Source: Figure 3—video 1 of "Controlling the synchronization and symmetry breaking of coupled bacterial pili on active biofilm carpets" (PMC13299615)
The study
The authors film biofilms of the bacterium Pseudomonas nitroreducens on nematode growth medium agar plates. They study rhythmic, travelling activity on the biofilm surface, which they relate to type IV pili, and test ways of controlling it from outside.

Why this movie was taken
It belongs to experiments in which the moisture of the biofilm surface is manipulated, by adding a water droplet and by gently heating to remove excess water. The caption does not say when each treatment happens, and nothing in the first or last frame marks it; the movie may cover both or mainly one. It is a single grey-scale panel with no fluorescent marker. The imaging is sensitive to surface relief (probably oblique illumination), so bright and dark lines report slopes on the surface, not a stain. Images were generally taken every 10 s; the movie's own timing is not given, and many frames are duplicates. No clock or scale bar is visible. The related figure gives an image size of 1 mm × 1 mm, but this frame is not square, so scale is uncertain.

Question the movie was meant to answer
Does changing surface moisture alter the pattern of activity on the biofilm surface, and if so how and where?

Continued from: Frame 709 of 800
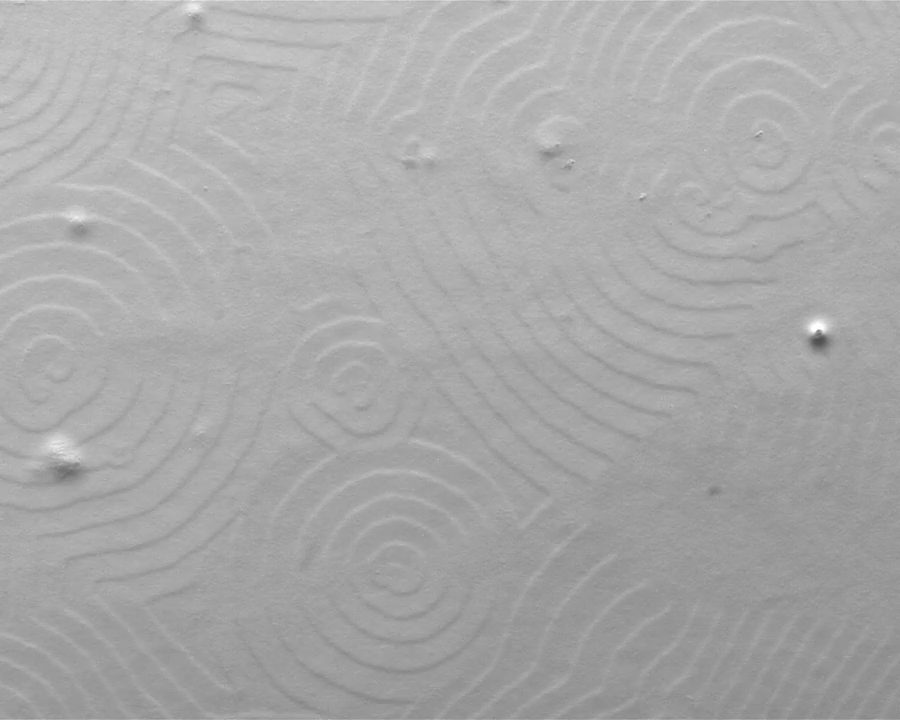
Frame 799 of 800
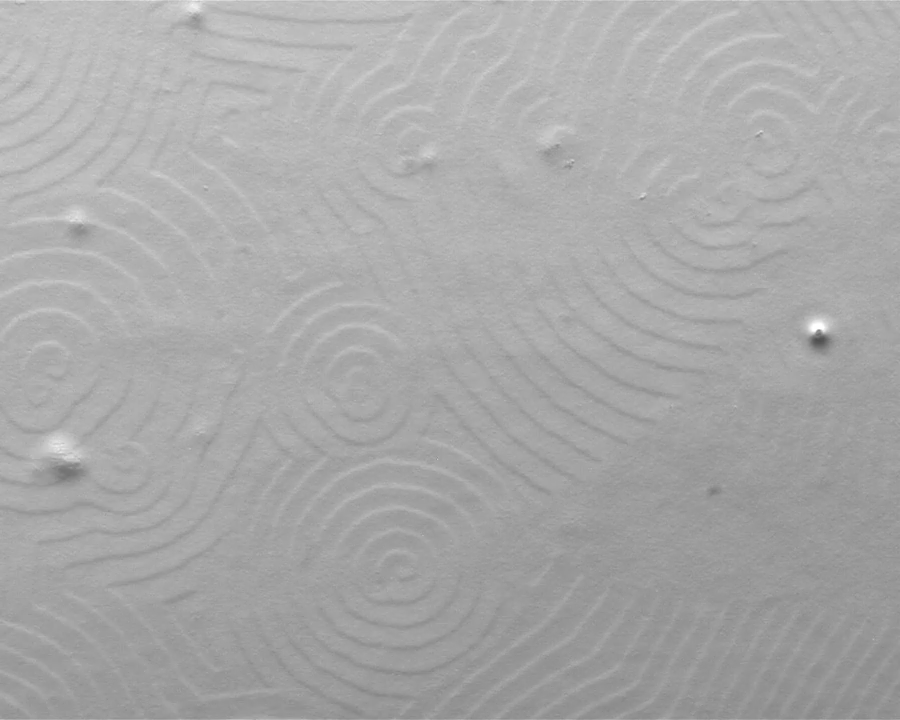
A new pacemaker establishes itself inside the original pacemaker's own territory, just beside the large mound. Passing fronts carried a kink there; a faint curl is present at the start of this interval, returns cycle after cycle, and becomes a small, nearly closed loop, while fronts just beyond turn wavy. This best fits local wave break, perhaps because cells at the mound's flank recover late or sit under a different water film. The original pacemaker, now at about 5.3 frames per wave, is among the slowest sources, and waves from the upper left also press into its territory.

Rank changes again elsewhere. The upper-right centre's gaps narrow by about a quarter, so its earlier widening was temporary. The left of the upper mounds gains rings, and the small centre above the lower one enlarges. Closely spaced fronts at lower right replace the last widely spaced, wavy ones.

Over the movie, the biofilm moved from a few widely spaced sources to many competing ones, as the interval between waves fell from about 14 frames to about 5. Changed moisture could have caused this, and so could warming itself, but with no visible treatment mark neither wetting nor heating can be assigned.

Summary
The biofilm surface behaves as a sheet of coupled, repeatedly firing units. Cells probably pull, perhaps through type IV pili, pass the activity to neighbours and then need time before pulling again. Waves of surface relief therefore travel while the mounds stay nearly in place, and they erase each other on collision. The movie does not show whether cells wait to be triggered or cycle on their own. No clock is shown, so times are frame numbers.

In frames 1–9, a counter-rotating pair of tips sends closed waves outward against widely spaced waves from beyond the field, one about every 14 frames. The whole field then speeds up together, to about 8 frames per wave by frame 109, 6 by frame 209 and 4.8 by frame 460. Near the original pacemaker, front speed stays nearly the same, so the waves crowd because cells fire more often. From about frame 51 a front in the lower biofilm breaks and a ring centre forms there; others begin beside the upper mounds and in open biofilm.

From frame 309, faster repeaters take territory and weak centres fall silent. Ranks keep changing, but the changes in tempo are small: the lower centre slows by about a tenth by frame 509 and speeds up again by frame 709, while its gaps nearly double and shrink. After about frame 500 much of the field slows slightly, to about 5 frames per wave. By frame 799 a new loop curls beside the large mound.

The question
The movie answers this only partly. Activity clearly changes: firing becomes about three times as frequent, nearly in step across the field, mostly between frames 30 and 209, and many new centres appear. A shared, early change that then levels off is what an altered surface condition could produce. It is less like spontaneous drift: in another movie of the study (Figure 1—video 1) the rhythm stays within a few percent for 240 frames, nearly 30 waves. That biofilm differs in pattern, so it is not a matched control.

No droplet edge, drying boundary or treatment mark is visible. Heating could also act directly, since an 8° change has been reported to double the speed of pilus retraction in other work (PMC11125545). The movie therefore shows how and where activity changed, but cannot separate wetting, drying and warming.

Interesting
1. Small differences in tempo make large differences in pattern. At the lower centre a change of about 10% in firing interval goes with a near doubling of wave spacing, and widely spaced fronts run faster (frames 409–709). The measurement is clear; whether it reflects coupled oscillators or cells near their recovery limit is not. Test by imposing waves of chosen frequency, for instance with local warming, and measuring speed.

2. Mounds may locally change firing. Some host rings (frames 109–309), the bright mound later loses its own (frame 509), and a loop curls beside the large mound (frame 799). Silent mounds and centres in open biofilm make this only moderately likely. Test by placing inert beads on the biofilm and comparing wave starts there with those at random sites.

3. Crowded waves may deform the surface less. Around the original pacemaker, front contrast falls by about 40% as the gaps close, and recovers slightly as they reopen. The lower centre shows no such link, and oblique lighting hides fronts running in some directions, which probably explains the nearly smooth biofilm at the right in frame 799. I am therefore unsure. Test with height mapping, or by rotating the light, while imposing different wave rates.

